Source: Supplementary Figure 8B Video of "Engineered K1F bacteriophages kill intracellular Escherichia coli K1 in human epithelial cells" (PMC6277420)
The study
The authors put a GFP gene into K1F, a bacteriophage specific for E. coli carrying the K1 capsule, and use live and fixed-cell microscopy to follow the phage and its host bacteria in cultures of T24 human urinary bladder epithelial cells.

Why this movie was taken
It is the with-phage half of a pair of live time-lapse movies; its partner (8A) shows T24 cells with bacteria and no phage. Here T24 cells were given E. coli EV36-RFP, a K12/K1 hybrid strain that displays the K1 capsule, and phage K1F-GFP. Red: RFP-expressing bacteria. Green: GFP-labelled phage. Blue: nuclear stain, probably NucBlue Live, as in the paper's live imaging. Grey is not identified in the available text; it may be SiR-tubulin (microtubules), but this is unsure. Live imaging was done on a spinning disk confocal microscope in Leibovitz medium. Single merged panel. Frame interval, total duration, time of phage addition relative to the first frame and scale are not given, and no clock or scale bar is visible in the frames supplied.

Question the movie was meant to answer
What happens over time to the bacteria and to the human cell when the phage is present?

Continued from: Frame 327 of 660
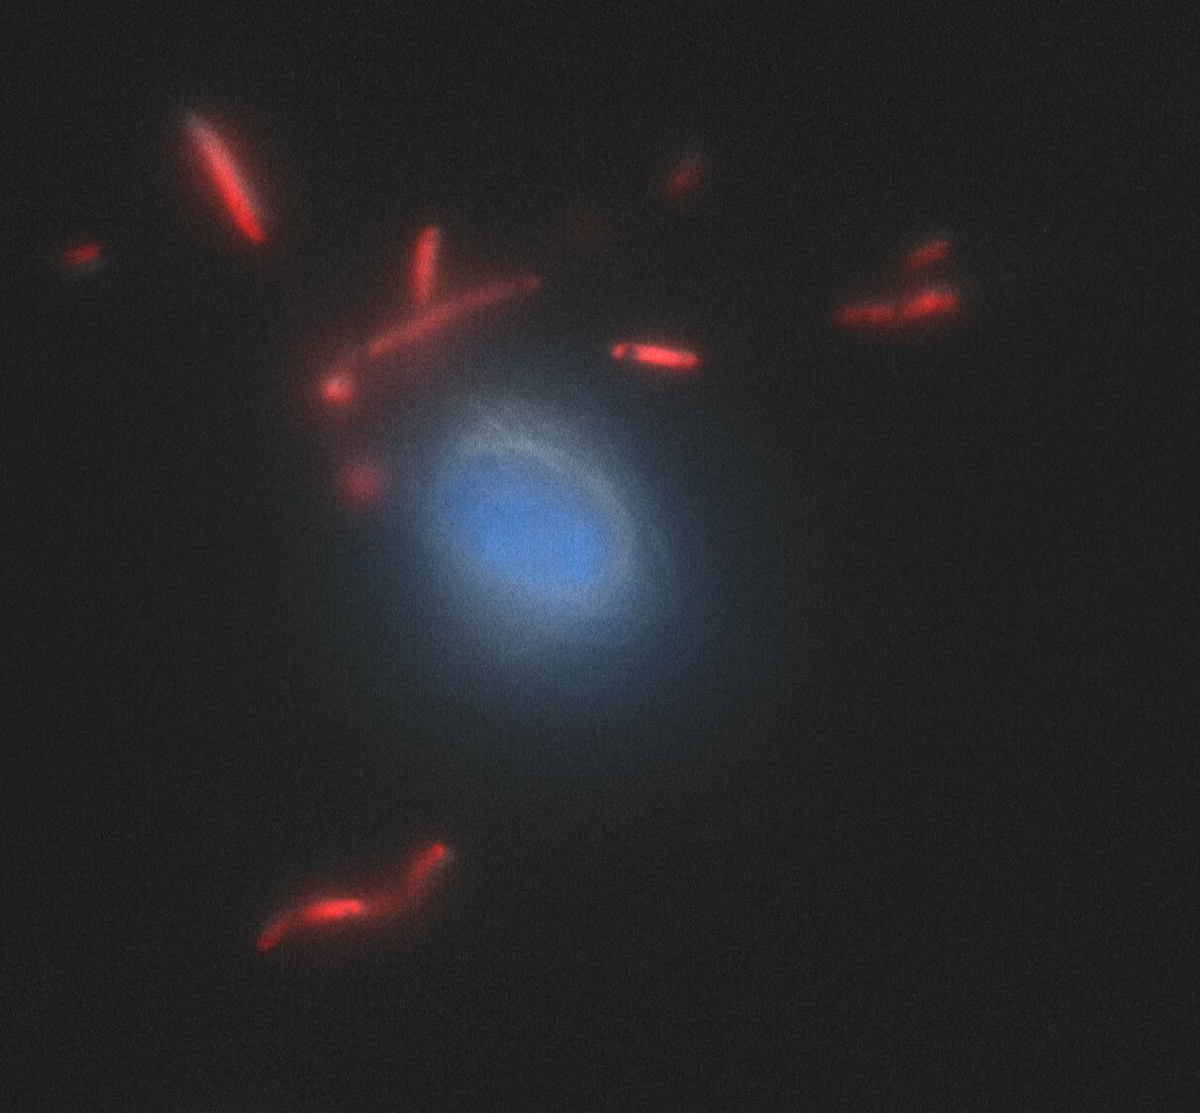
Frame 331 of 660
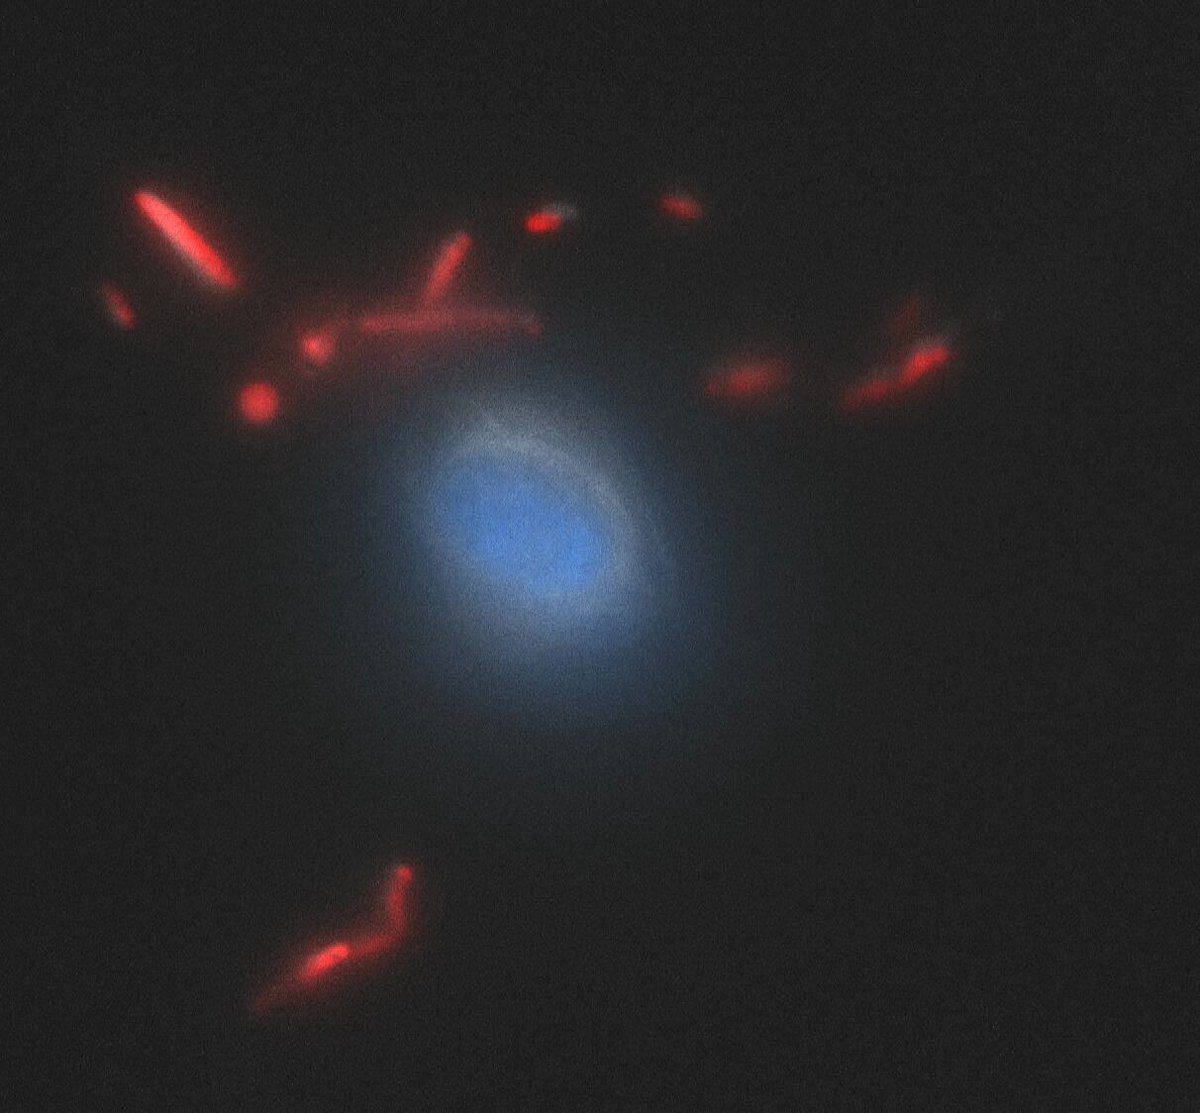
EV36 remains largely rod-shaped and RFP-filled, but the body beside the T-shaped group is a truly rounded cell. As it comes into focus and moves away from the T24 cell, it becomes a smooth, evenly filled, sharp-edged disc about twice as wide as nearby rods. A focused rod on end should be only one rod-width across, and this body has now looked circular in every sharp view while rods around it turned. Rounding suggests a weakened wall, which phage lysis enzymes can cause, but so can other stress, and no K1F-GFP accompanies it. Its retained RFP means it has not burst.

The disc swings around the T's bright end in the same sense as the T turns, but farther, so any link must be flexible. The long rod rocks back and then partly returns, which argues against one shared flow and favours independent tumbling. The zigzag chain bends more sharply without breaking. The single rod near the T24 cell apparently drifts away, and the T24 nucleus remains intact.

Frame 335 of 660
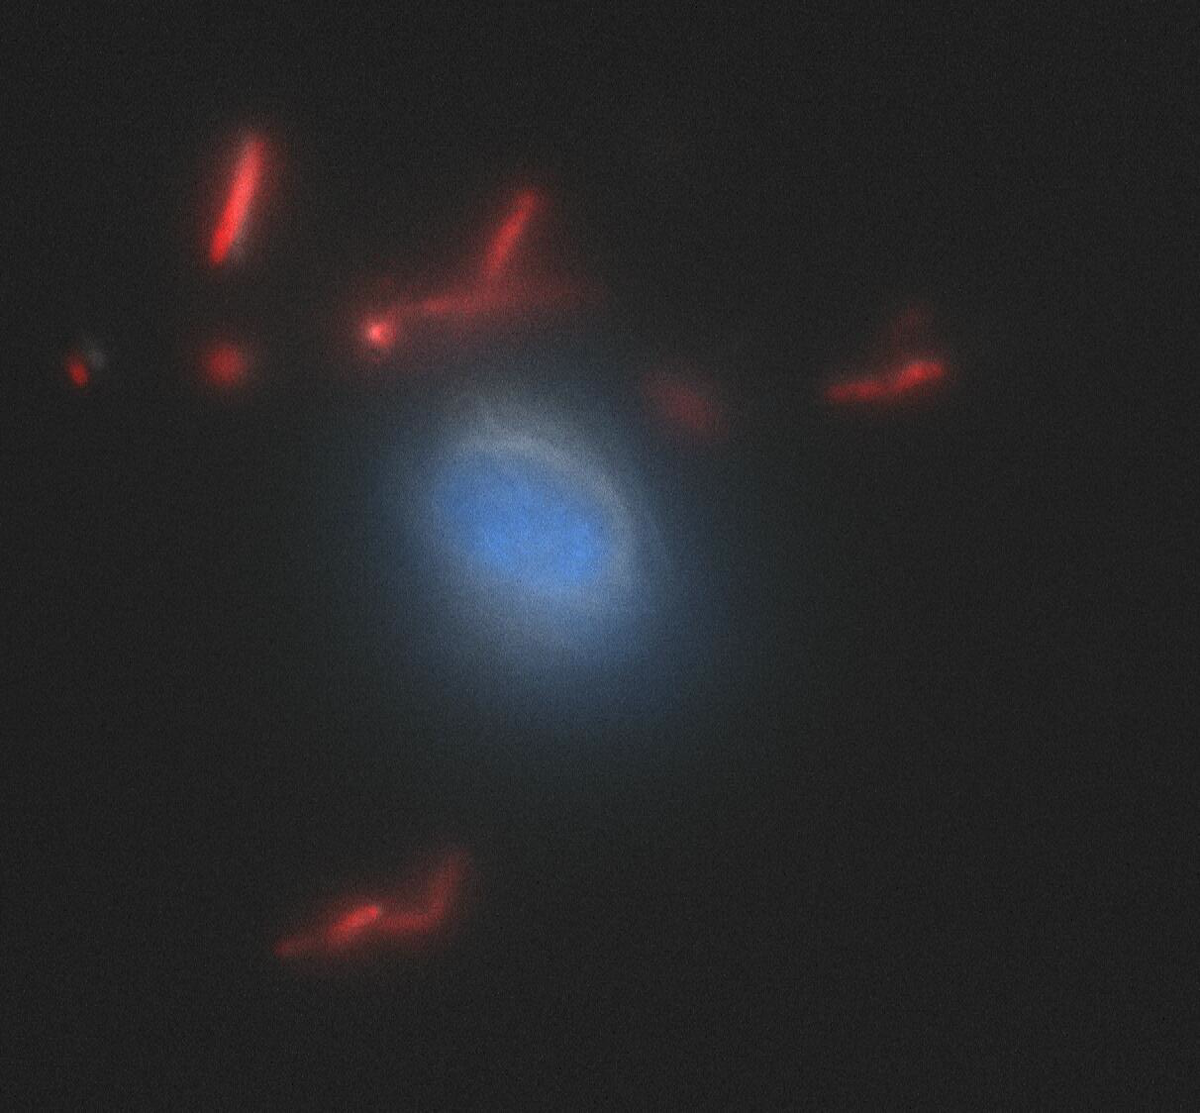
EV36 is still moving as intact, RFP-filled bodies, and no K1F lysis is visible. The rounded cell fades almost to nothing and then returns nearby, dimmer and fuzzier but still circular. RFP lost from a burst cell would not come back, so it most likely left the focal plane and re-entered. Its width stays about the same through this dimming, which keeps a round, wall-weakened cell the better reading. It and the T-shaped group also move apart, roughly doubling the gap between them, so they are probably separate.

The T's bright end tightens while its opposite end blurs, as a tilting chain would. Its short arm now looks longer than before and bends at the tip, as if another cell had joined the end or unfolded from it. The zigzag chain blurs and sharpens with its kinks preserved, and the long rod swings to nearly upright without hinging. Two small rods leave view, consistent with swimming or drift. Another nears the T24 cell but blurs, so contact is unresolved. No clear K1F-GFP appears, and the T24 nucleus is unchanged.

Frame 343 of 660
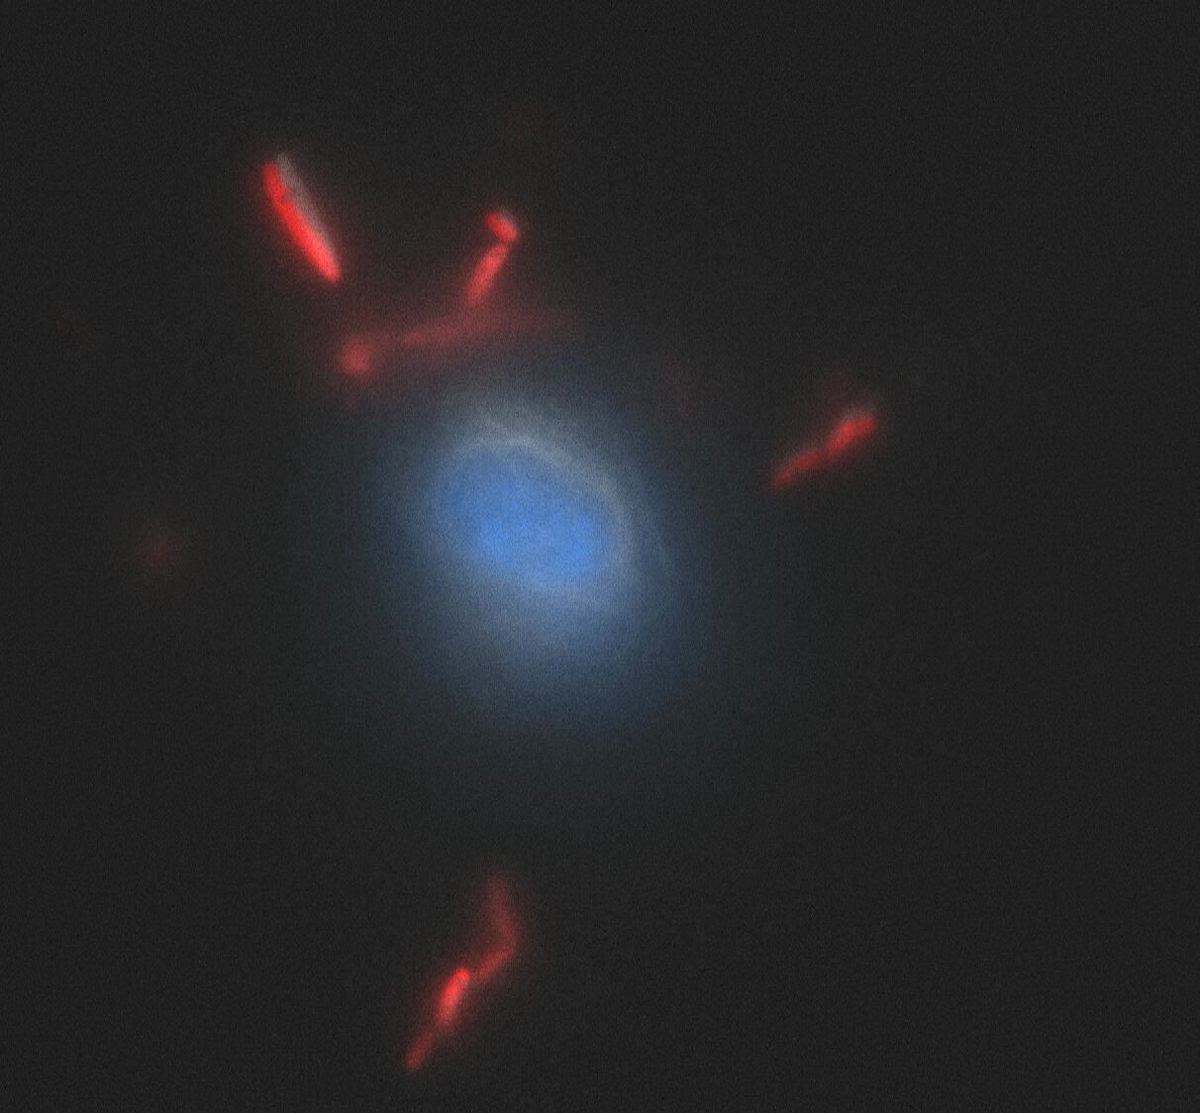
EV36's largest group has apparently gained a cell. The T-shaped group's short arm is now about a third longer than in any earlier sharp view, and a dark gap in its RFP separates the original shaft, unchanged in length, from a stubby end cell. That cell swings about the joint, from leaning outward, to in line with the arm, to folding back the other way, without separating. Growth could not add this length in so few frames, and a new septum would divide the old length rather than extend it. A small bacterium sticking to the tip therefore fits best, though a sister previously hidden end-on cannot be excluded. The long rod shows a faint notch near one end; it may be forming a septum.

The short companion follows the V-shaped group as it moves and tilts, supporting a link. The rounded cell fades gradually while blurring, more like loss of focus than sudden phage lysis. The rod beside the T24 cell also fades, so lasting contact is unproven. No distinct K1F-GFP appears, and the T24 nucleus and fibres are unchanged.

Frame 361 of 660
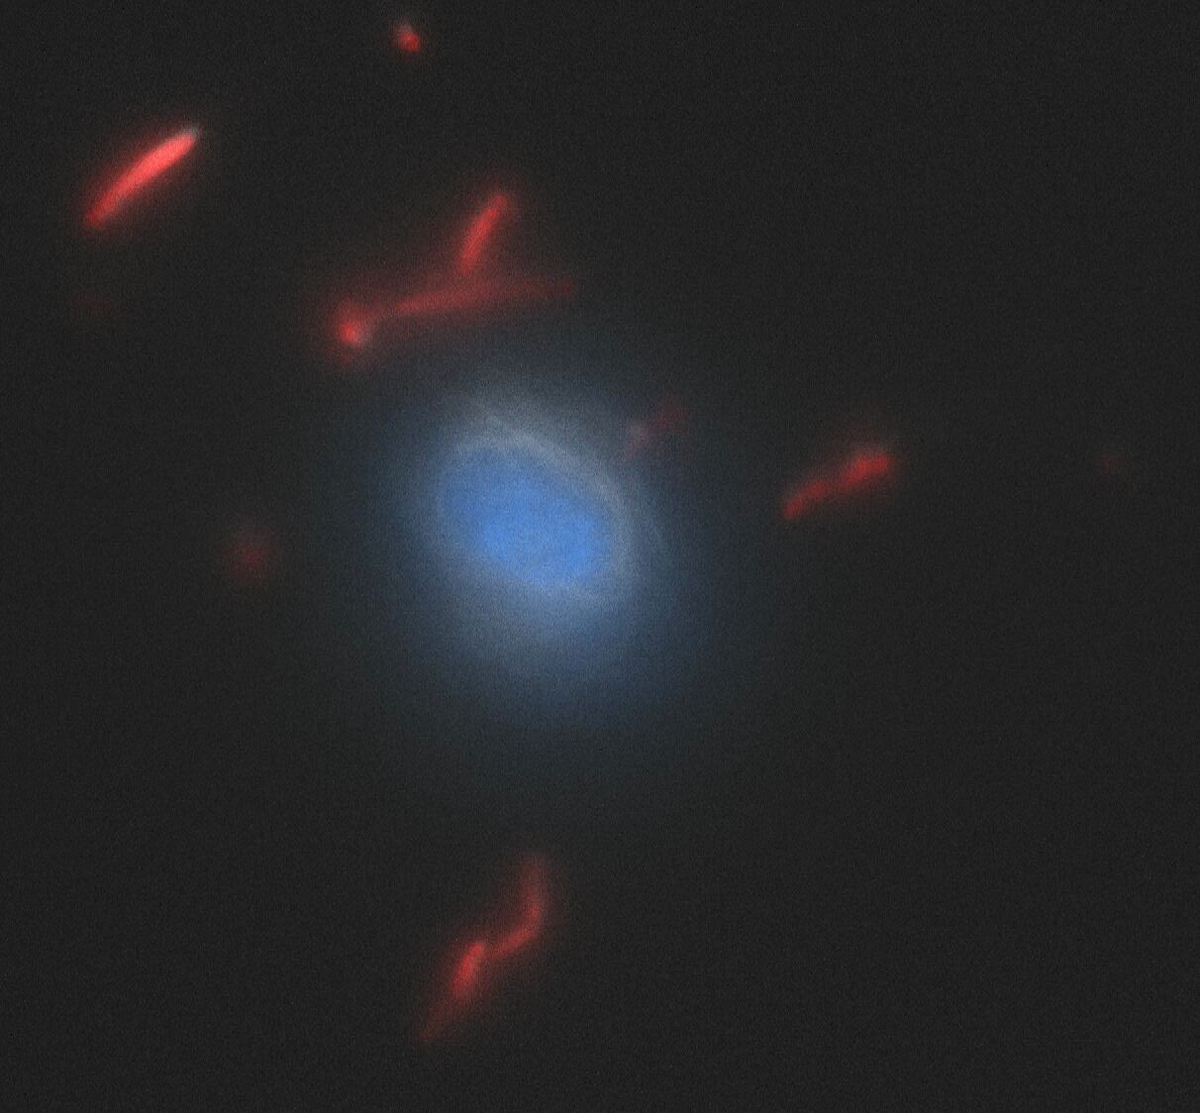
EV36 is holding its number around the T24 cell, and the end cell on the T-shaped group's short arm stays attached. It swings from folded to nearly straight and then rocks at the same joint without coming free, so the link behaves like a flexible hinge. A pole-to-pole attachment would do this, whether it came from adhesion or from an unseparated sister.

The long rod rotates through wide angles, reverses, and moves away from the T24 cell, while the T keeps nearly the same heading. A shared flow cannot explain that; the T's larger size probably slows its turning. The notch I reported in the long rod does not deepen or persist, so evidence for a septum there is weak.

The rounded cell sharpens again on the far side of the T24 cell's flank, still a disc of the same width, then dims as it leaves focus. It has kept its shape and RFP, so rounding here is not a brief prelude to bursting. A short rod reaches the T24 cell's flank and lies close to it as it dims, but lasting adhesion is unproven. No clear K1F-GFP appears, and the T24 nucleus stays smooth.

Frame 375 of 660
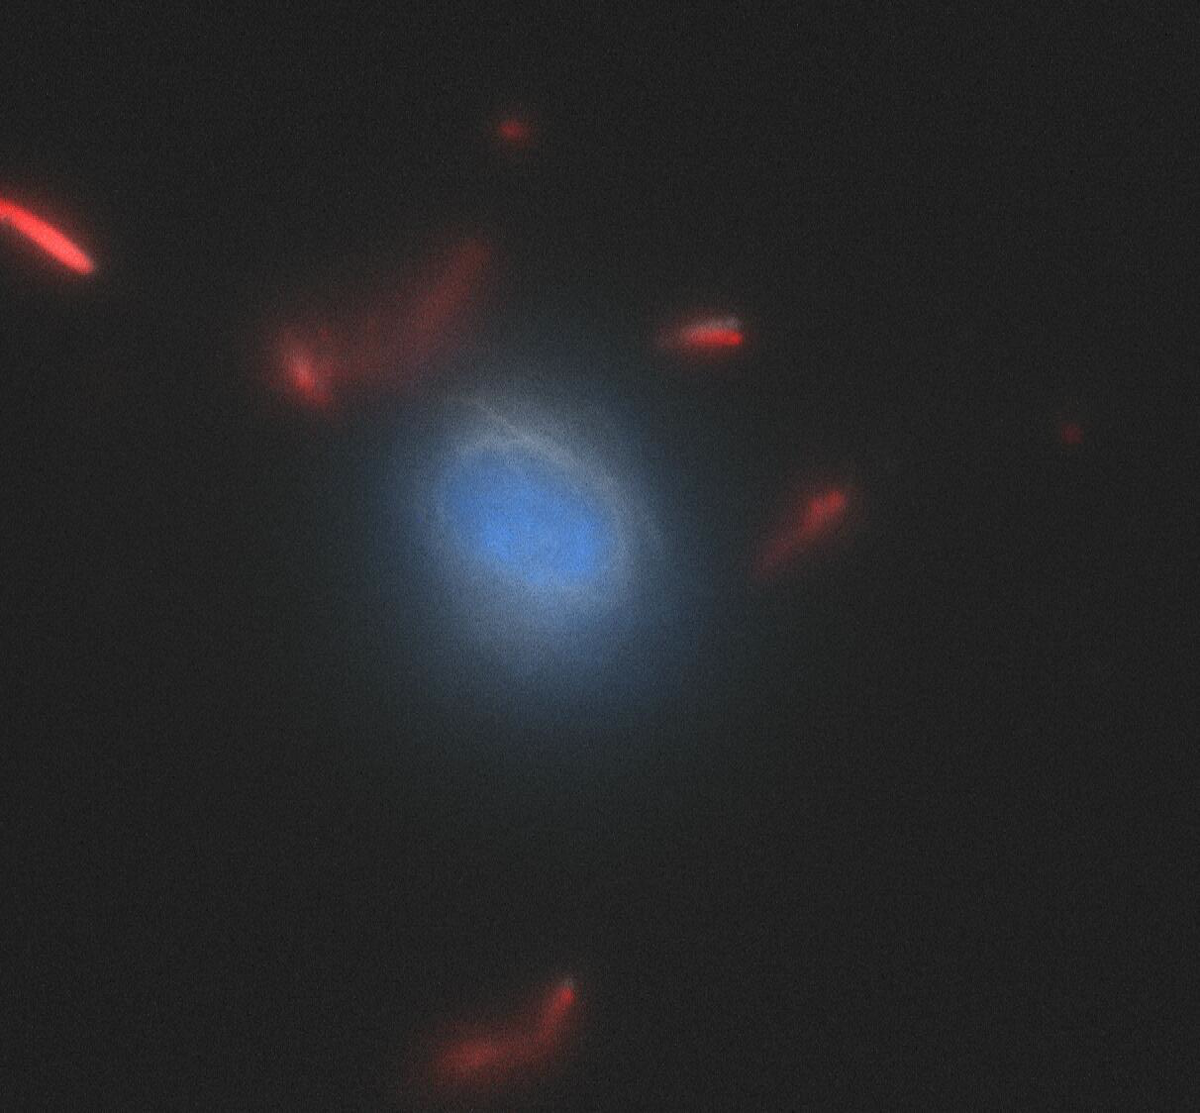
EV36 is still only passing by the T24 cell, without settling on it. The short rod that had dimmed at the cell's flank is almost lost, then a sharp rod appears in nearly the same place, moves outward and turns. If this is the same bacterium, it was out of focus rather than lysed, and its contact did not become lasting adhesion.

The T-shaped group tilts again: its long body and then its short arm blur, while the bright end spot stretches into a stubby rod set across the body. That supports a bacterium previously seen nearly end-on, probably joined at a bend, over a rounded, wall-damaged cell. The long rod swings through roughly a right angle without hinging and starts leaving view, while the zigzag chain flexes and drifts away from the T24 cell.

The separate rounded body fades from view, its fate unresolved. No clear K1F-GFP or bursting appears, and the T24 nucleus and fibres are unchanged.

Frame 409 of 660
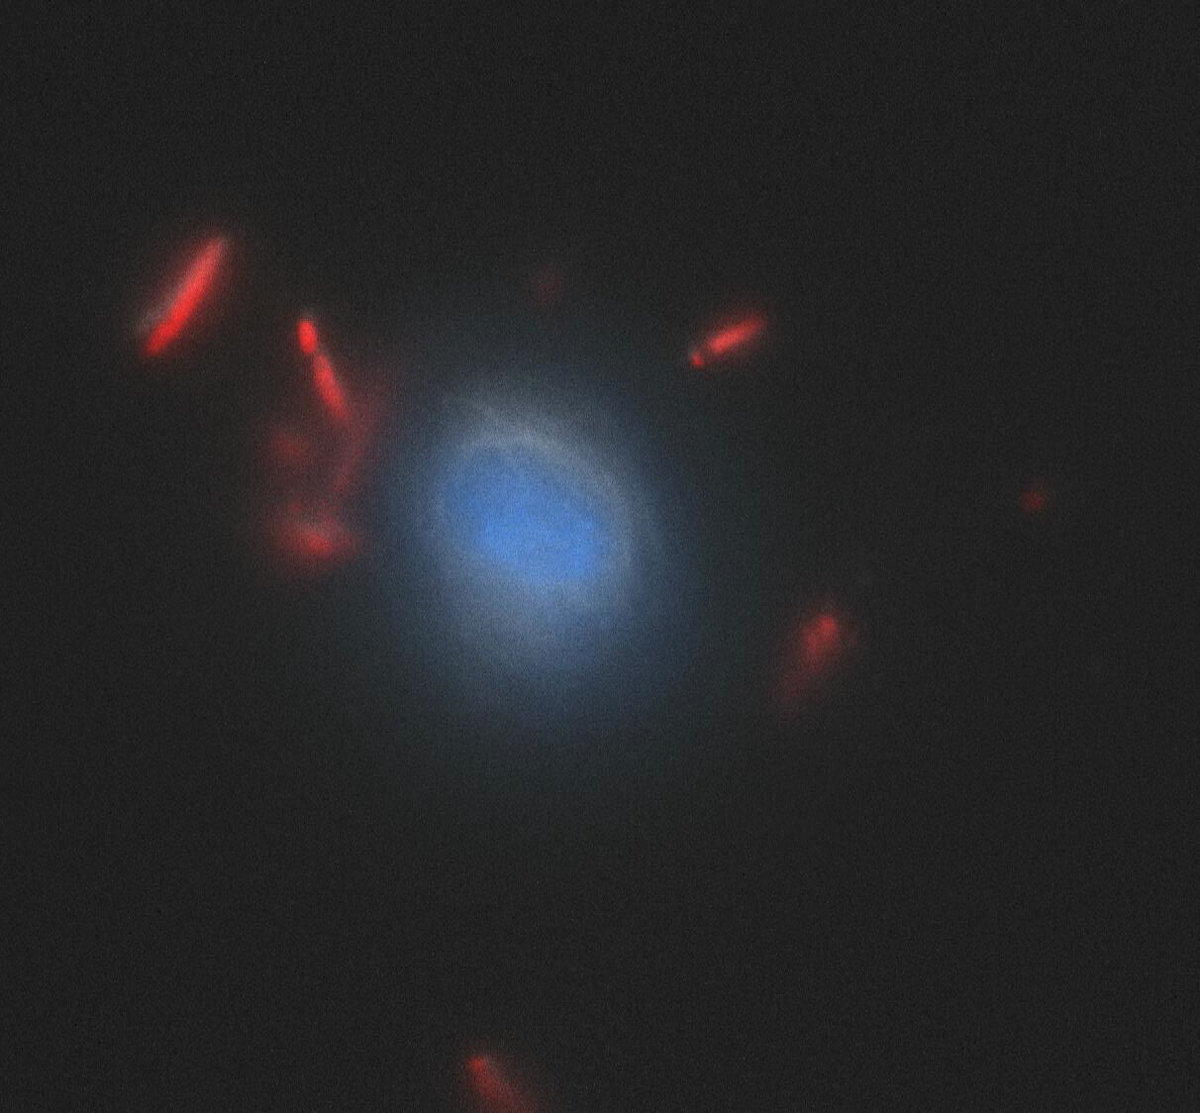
EV36 cells stay linked even as their largest group tumbles past the T24 cell. The T-shaped group turns through roughly a right angle, bringing its short arm into focus as two RFP-filled segments separated by a clear dark gap. Before that, the end segment bends one way, then the other, then comes nearly into line. This confirms two cells hinged at their poles; the joint alone does not tell sisters from a bacterium that stuck on. The long body stays hazy beside the T24 cell, and a faint round body appears near it; it could be another member tilting into focus or the earlier rounded cell returning.

A rod beyond the T24 cell refocuses with an RFP gap near one pole, much like the gap seen before. If it is the same bacterium, the persistence suggests an off-centre septum, though an inclusion remains possible.

A long rod re-enters and rotates without hinging, probably the filament that had been leaving. The zigzag chain is now mostly out of view, which is loss by drift, not lysis. No clear K1F-GFP appears, and the T24 nucleus stays intact.

